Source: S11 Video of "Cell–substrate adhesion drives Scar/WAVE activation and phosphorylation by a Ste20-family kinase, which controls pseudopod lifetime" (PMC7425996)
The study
The authors examine how the Scar/WAVE complex, a five-protein complex that promotes actin polymerization through Arp2/3, is phosphorylated, and what this means for pseudopods. They use Dictyostelium amoebae and mammalian cell lines; this movie shows Dictyostelium.

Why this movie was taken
SepA, a Ste20-family kinase, was picked out as a candidate in a search for proteins close to the Scar complex. The movie compares wild-type cells (left, labelled WT) with cells lacking SepA (right, labelled sepA-). Both express HSPC300-GFP (green), a tagged subunit that reports where the Scar complex is. Cells migrate under agarose up a folate gradient and are imaged by AiryScan confocal microscopy. One frame every 3 s; the printed clock runs from 00:00 to 01:27 (min:s). No scale bar is visible and the direction of the gradient is not marked.

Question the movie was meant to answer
Where is the Scar complex in each genotype, and how do its distribution and the cells' shape change over time?

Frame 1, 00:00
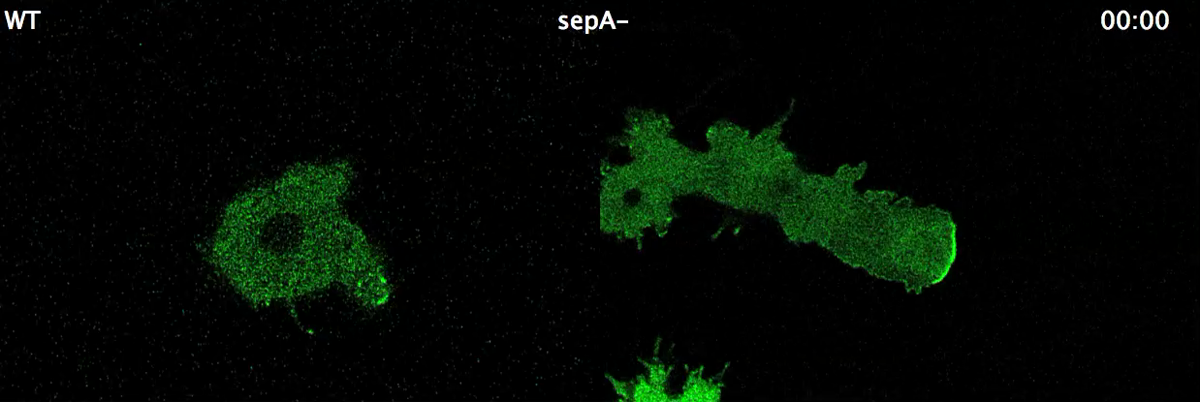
Each amoeba crawls by switching on actin assembly at a small part of its edge. The Scar complex waits in the cytosol, largely autoinhibited. In other work, active Rac binds and opens it, and it then drives Arp2/3 to build the branched actin that pushes out a pseudopod [PMC8700165]. HSPC300-GFP therefore reports both the cytosolic reserve and the small recruited fraction, but it shows neither actin nor phosphorylation directly. The comparison asks whether loss of the kinase SepA alters how much Scar gathers at the edge, how far the patch spreads and how long it lasts.

At the start, both genotypes hold most of their complex in the cytoplasm. The wild-type cytoplasm surrounds a dark round region, probably the nucleus. In the sepA- cell the nucleus is probably the dim oval near mid-length, whereas the smaller, much blacker disc toward the opposite end is probably a fluid-filled vacuole. The wild-type cell is compact, and it has recruited Scar only as short, broken patches around the tip of one small pseudopod; its other broad lobe lacks clear enrichment. The sepA- cell is long, with one continuous Scar arc, about three times as bright as its cytoplasm, capping its broad end, presumably the leading edge. Its flanks carry knobs and spikes with little Scar, and its far end is cut off by the edge of view. A single frame cannot show whether that arc is stable or whether the elongated shape results from it. The mutant's neighbour, only partly in view, has a brighter cell body, so expression probably varies and patch brightness should be judged against each cell's own cytoplasm.

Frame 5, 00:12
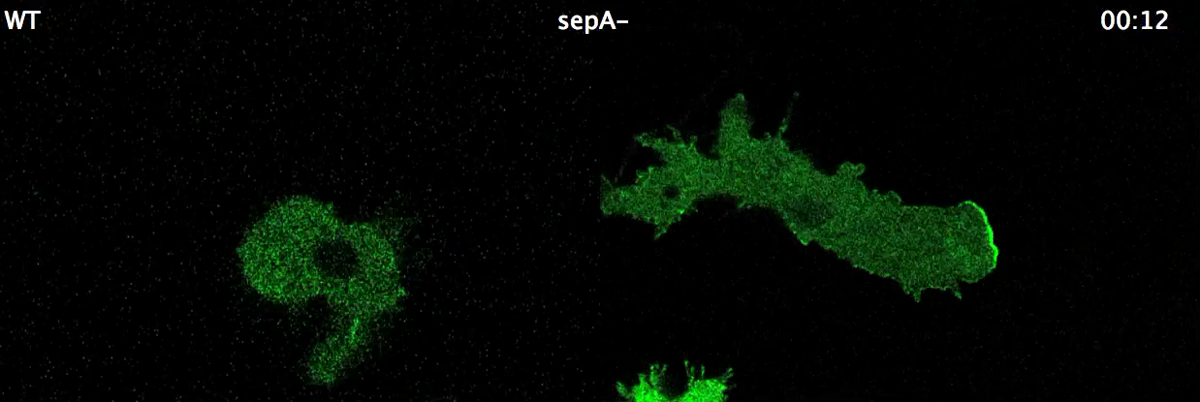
The wild-type cell abandons one site of Scar recruitment and starts others within seconds. The patches on its small pseudopod fade by 00:03 to 00:06 as that pseudopod broadens into a lobe, which keeps only faint, patchy edge signal. A separate thin protrusion then emerges beside it, carries a bright Scar spot at its tip at 00:09, and lengthens by 00:12, when the signal is a streak along its flank. The opposite lobe withdraws and the nucleus shifts toward the protruding side, so the cell is probably redirecting its cytoplasm. The new protrusion looks blurred at first, so some Scar there may lie outside the focal plane.

The sepA- cell keeps its arc throughout, and that end advances steadily, confirming it as the leading edge. The arc bends and shifts toward one corner but never disperses, suggesting that recruitment is renewed where it already exists. Behind the nucleus, a side lobe extends without comparable Scar, perhaps driven by pressure from contraction. The black disc toward the rear moves forward and shrinks to about half its area by 00:12, as a vacuole emptying its fluid would, which fits a contractile vacuole better than a nucleus.

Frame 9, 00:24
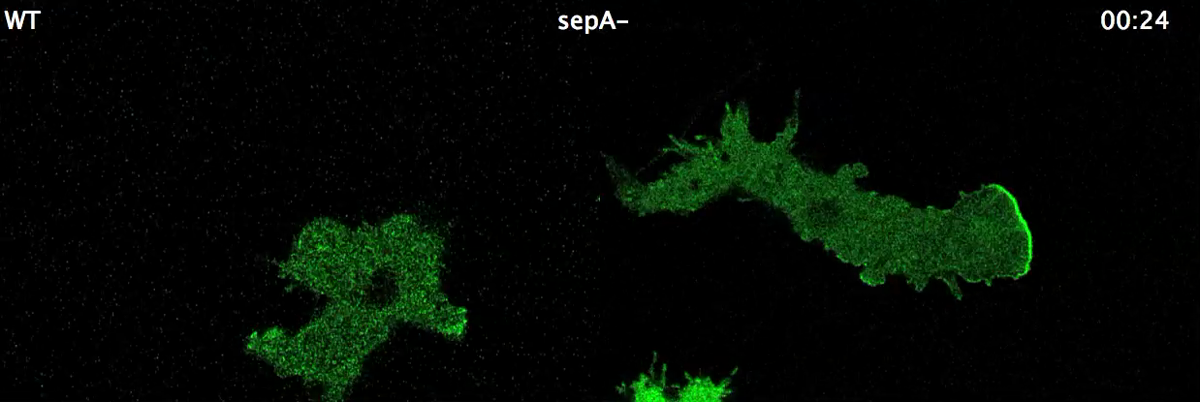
The wild-type cell now runs several short-lived Scar sites at once, so its protrusions compete. The thin protrusion swells into a broad lobe, with cytoplasm probably flowing into it, and carries a small Scar patch at its tip at 00:15 and its side at 00:18. That patch is hardly visible by 00:21, although part of the lobe has left view. Meanwhile Scar flashes on the opposite flank at 00:18, then near one corner at 00:21. By 00:24 two narrow pseudopods point in nearly opposite directions, each with Scar at its tip, while the old round lobe shrinks. Two of these patches are lost within about 6 s of appearing, but the corner patch persists and now tips one of the pseudopods, so lifetimes differ within one cell.

The sepA- cell instead keeps its single front: the arc stays continuous and lengthens by nearly half as that end advances and fans out. At 00:24 a knob on the flank near the nucleus gains a small Scar cap, so recruitment is not confined to the front. The rear tip, fully in view only by about 00:21, is thin, while side spikes and knobs hardly move, perhaps held by adhesion. The rear vacuole shrinks almost to nothing by 00:24. In other work the contractile vacuole lies at the rear of streaming cells and discharges there [PMC9344532], so this is probably a discharge.

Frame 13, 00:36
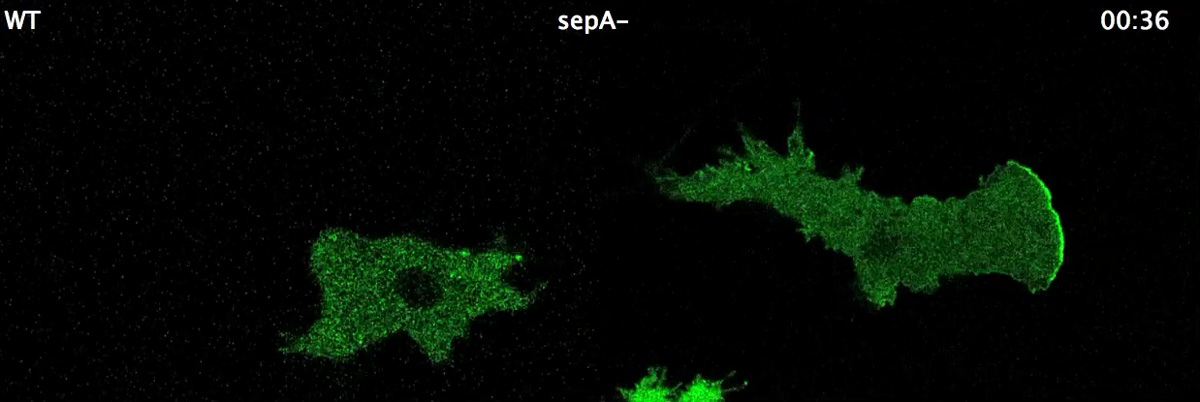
The wild-type cell resolves its competition in favour of one pseudopod, but that front then splits. The opposing pseudopod loses its tip Scar by about 00:30 and narrows into a tail-like point, while the winner broadens, moves its Scar cap from one corner to the other by 00:27, and surges forward by 00:30 with Scar along its tip and one flank. A side pseudopod also gains a Scar tip at 00:30, then largely loses it. By 00:33 the front forks, with Scar on both prongs, and at 00:36 only small Scar spots remain on one side of its ragged edge. The winner has thus carried Scar in some form for at least 12 s, close to the 12 s mean patch lifetime reported for Abi-deficient cells rescued with normal Abi [PMC8700165], before recruitment failed along most of its edge.

The sepA- cell renews its arc along an advancing, widening fan. Its rear and nucleus move at least as fast as the front, so the cell shortens slightly. The small knob near the nucleus loses its Scar cap by 00:27, then grows into a blunt lobe with modest Scar along its rim at 00:30 and 00:36. Its bulging therefore probably involves actin assembly driven by Scar as well as any internal pressure.

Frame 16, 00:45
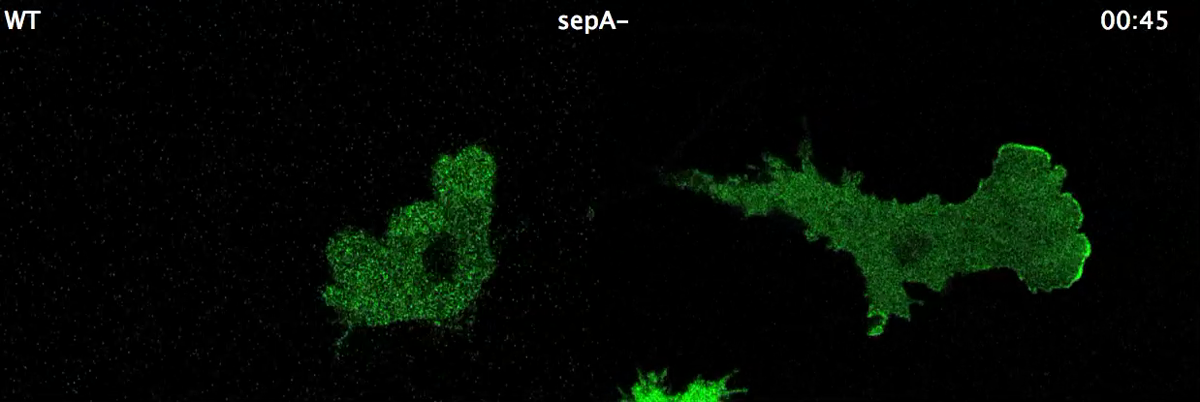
The wild-type cell turns by replacing its front. The forked front loses its Scar spots and shrinks to thin threads, while a quiet stretch of edge near the nucleus recruits a Scar crescent at 00:39. That new pseudopod surges out roughly at right angles to the old one, still capped at 00:42. By 00:45 the cap is gone, the tip has stopped advancing and become two-lobed, and a neighbouring bulge has risen without clear Scar enrichment, perhaps pressure-driven. Losing Scar as extension stalls fits Scar sustaining protrusion, though 3 s sampling cannot give their order.

The sepA- arc now breaks up: it is at its longest at 00:39, when a notch appears, and becomes a scalloped edge, with Scar strongest at opposite ends of the fan by 00:45. Recruitment is therefore not uniformly stable without SepA, but its segments share one advancing front. The lobe near the nucleus lengthens and turns ragged, with Scar strong around its tip at 00:39 and again at 00:45, when the signal rings a small dark centre. In other work Scar rings also mark macropinocytic cups [PMC5154761], so the tip may be forming a cup, but one focal plane cannot show that.

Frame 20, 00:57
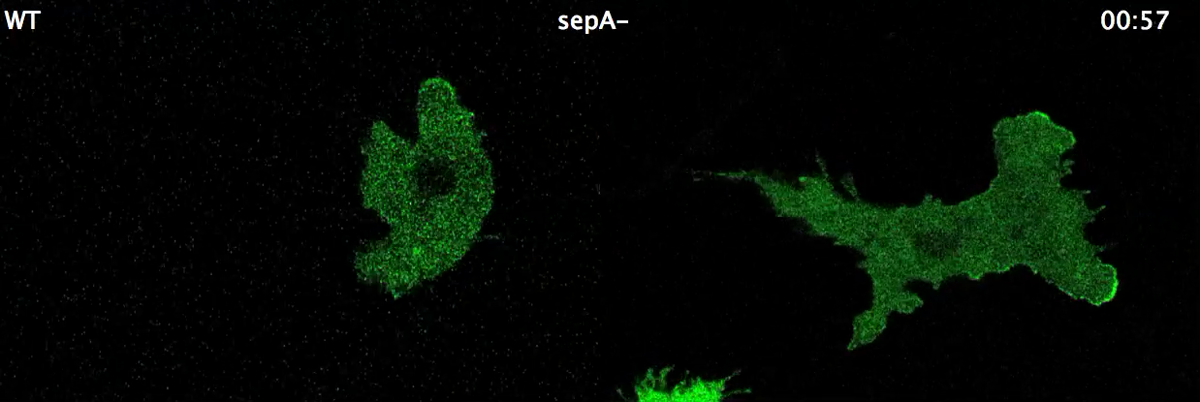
The wild-type cell reinforces one front again by testing several sites and keeping few. One lobe of its two-lobed tip gains Scar at 00:48, as does the far flank of the other lobe. The first grows into a thin pseudopod, still tipped with Scar at 00:51, then loses that tip and shrinks by 00:54, while the flank patch is gone by 00:51. Scar meanwhile gathers on the adjacent broad lobe and on a side bulge at 00:54. By 00:57 only the broad lobe has surged outward, with a thin cap, while the bulge has lost its patch. The nucleus follows and the old lobe at the opposite end narrows, so cytoplasm is probably being drawn toward the winner.

The sepA- front splits into two diverging pseudopods. Scar persists at both ends for about 12 s, though one cap is weaker and patchy by 00:57. Between them, the edge loses most of its Scar, barely advances and keeps thin spikes, consistent with local Scar loss ending broad protrusion. The lobe near the nucleus keeps a Scar-bright tip to about 00:54 and has largely lost it by 00:57, yet lengthens slightly, so Scar there was transient too.

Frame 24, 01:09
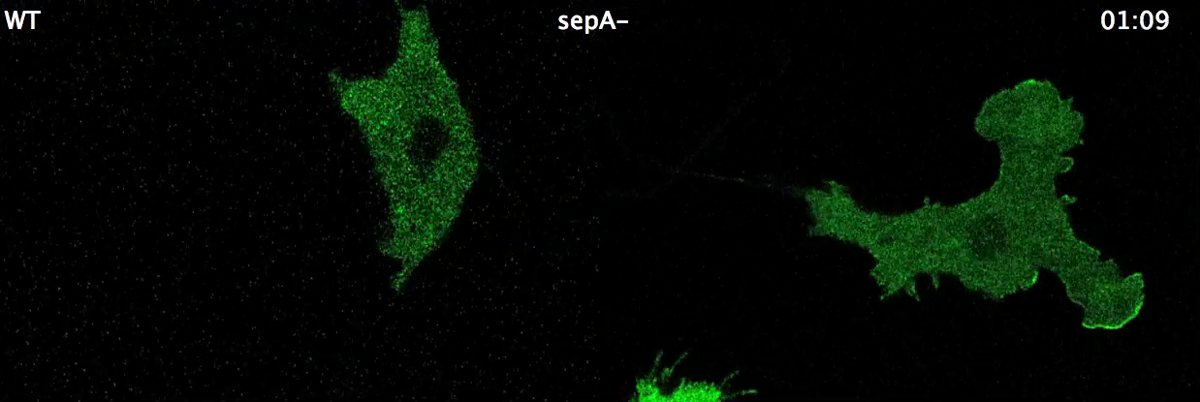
The wild-type cell drives one pseudopod out fast, then lets it fail while testing another site. The Scar cap strengthens at 01:00 and persists through 01:03 as the pseudopod lengthens, so this lobe has been capped for at least 9 s. At 01:06 its end lies at the edge of view, and by 01:09 a blunt end without a Scar cap has pulled back inside, trailing a thread, so the pseudopod is already withdrawing. Also at 01:06 the old side lobe, quiet since 00:57, bulges with a strong Scar crescent. By 01:09 that Scar is gone and the bulge has collapsed to a point, so recruitment and loss fit within about 6 s. The rear tapers as the cell stretches.

The sepA- cell keeps Scar on one of its two fronts, where the cap has lasted about 24 s since the fan broke up and spreads as the pseudopod widens. The other front keeps a broken rim to 01:03, nearly loses it at 01:06 and regains only a small patch by 01:09. It nevertheless advances about as far as the capped front, perhaps from residual actin assembly or cytoplasmic flow. A third, short-lived site opens on the edge below the nucleus, where small lobes carry Scar from 01:00 and most clearly at 01:06. The edge between the fronts retreats. By 01:09 the rear has become blunt, trailing a thin fibre, and the lobe near the nucleus has largely withdrawn, suggesting contraction and adhesion release.

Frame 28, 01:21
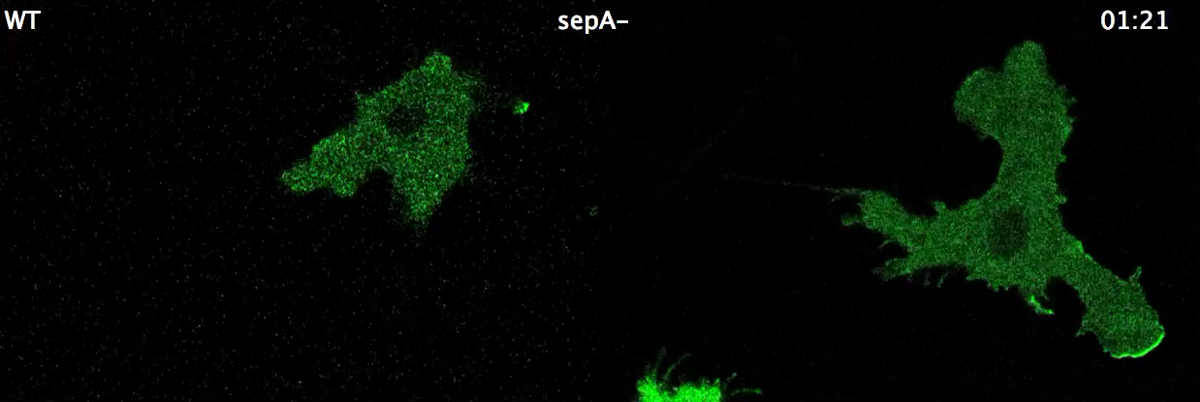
The wild-type cell finishes withdrawing its main pseudopod and replaces it. The pseudopod is drawn back into the cell body and is only a thread by 01:15, as a new one rises from a flank at a wide angle to it, with a Scar crescent at its tip. The crescent still caps the lengthening pseudopod at 01:18. By 01:21 it has gone, leaving an irregular, lobed end. On the other flank a small Scar patch appears at 01:12 and brightens at 01:15. The edge there then blurs outward, and at 01:21 faint signal bridges from it to a bright outlying spot, so the spot is probably the Scar-rich tip of a protrusion rising mostly out of focus. A blunt bulge elsewhere lacks clear Scar enrichment.

The sepA- cell renews Scar at its persistent front, now capped for about 36 s since the fan broke up and still advancing. Its other front regains a rim at 01:12 to 01:15, loses most of it by 01:18, then splits into two lobes that keep advancing. Thus, even without SepA, recruitment can be switched off locally while a separate front persists. The third site below the nucleus fades by 01:15, but a spike there carries a bright Scar streak at 01:21. The rear draws in behind a retraction fibre, yet the two diverging fronts keep the cell branched.

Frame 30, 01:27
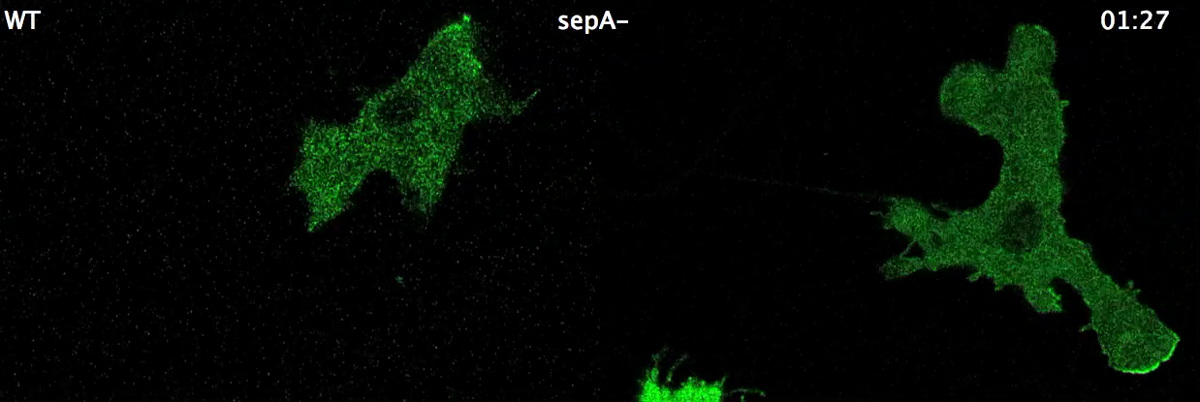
The wild-type cell splits its newest pseudopod and ends the movie already building another front. At 01:24 the lobed end has broadened, with a Scar crescent on one lobe and a patch at the opposite corner. By 01:27 both are gone, and the crescent lobe has narrowed to a point with little signal. The far end of the cell surges out meanwhile, with small Scar patches at 01:24 and a clear crescent at its tip, plus spots on its flank, by 01:27. The signal reaching to the outlying streak has strengthened, supporting an out-of-focus protrusion there.

The sepA- cell keeps Scar on its persistent front, about 42 s after the fan began to split, with a cap as long as at 01:24 and nearly as bright. The two lobes of the other front have only weak rims, yet that front still advances about as far as the capped one, so bright Scar at the edge does not by itself set the speed. The spike below the nucleus swells into a small protrusion with Scar at 01:24, weaker by 01:27. The rear keeps drawing in.

Together, these cells suggest that SepA helps limit how long Scar stays recruited, probably by promoting local turnoff. In other work, Scar is phosphorylated only after it has been activated [PMC7781634], and blocking Scar and Abi phosphorylation together lengthens patch lifetimes [PMC8700165]. One cell per genotype cannot establish this, nor show whether SepA phosphorylates Scar directly.

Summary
Amoebae crawl by recruiting the Scar complex from a cytosolic reserve to part of their edge, where, from other work, it drives Arp2/3 to build a pseudopod. HSPC300-GFP shows both pools, but not actin or phosphorylation. The wild-type cell keeps restarting this process. It runs competing Scar-tipped pseudopods at 00:24, holds Scar on the winner until it frays by 00:36, loses the Scar from its next front by 00:45, flashes Scar on a side bulge at 01:06 that collapses by 01:09, and withdraws its main pseudopod from 01:09 to 01:15. Its patches last from under 6 s to about 15 s, so its shape and direction change repeatedly. The sepA- cell instead renews one broad arc from 00:00 to about 00:39, advancing and fanning out. The arc becomes scalloped by 00:45, and the cell then splits into two fronts. One stays capped to 01:27, so Scar is present on that side of the front in every frame. The other has weak or intermittent Scar after about 00:57, yet advances about as fast. Small, transient Scar sites also open on the edge near the nucleus. The cell becomes branched as its rear draws in, leaving a retraction fibre. Local Scar loss therefore still occurs without SepA.

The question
The movie answers this partly. In both genotypes most Scar is cytosolic, with enrichment at some protruding edges. Wild-type Scar forms brief patches that jump between sites (00:24, 00:39 to 00:45, 01:06 to 01:09), and the cell's lobes often rise and collapse with them. In sepA-, Scar forms a longer-lived arc (00:00 to 00:39) and then a persistent cap (00:45 to 01:27); the cell goes from elongated to fanned to branched. The clearest difference is lifetime. The sepA- arc is also longer, but its cell outline is longer too, neither panel has a scale bar, and the grainier wild-type signal hides weak patches. In the study's companion movies, a second sepA- cell also fans out and branches, and a cell with phosphorylation-deficient Scar (S8A) also splits into two fronts with lasting Scar caps, which fits SepA limiting Scar's lifetime. However, a cell rescued with normal Scar also keeps patchy Scar along a broad front for tens of seconds, so cells vary. One main cell per genotype, no rescue and no phosphorylation readout leave the generality and mechanism open.

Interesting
1. The weaker sepA- front advances about as fast as the capped one and divides into lobes, though it has only a brief Scar rim at 01:12 to 01:15 (00:57 to 01:27). Myosin-driven pressure, inflow or another Arp2/3 activator could drive it; WASP can replace lost Scar in other work [PMC5800805]. I am fairly sure of the pattern but unsure of the cause. Imaging F-actin, WASP and Arp2/3 alongside Scar, with myosin II inhibited, would test this.

2. The sepA- arc fails between its ends, where advance then stalls (00:39 to 00:57). Local inhibition, limited Scar supply or changed membrane tension could split a front without SepA. I am confident of the split, but its cause is a guess. A Rac-activity reporter, a tension probe and varied Scar levels would help separate these.

3. The sepA- neighbour, whose body is about twice as bright, keeps many spikes and shows no broad arc in its visible part (00:00 to 01:27). Expression level or cell state might modify the phenotype. My confidence is low because most of that cell is out of view. Scoring many whole cells against HSPC300-GFP level, with a knock-in tag, would test it.

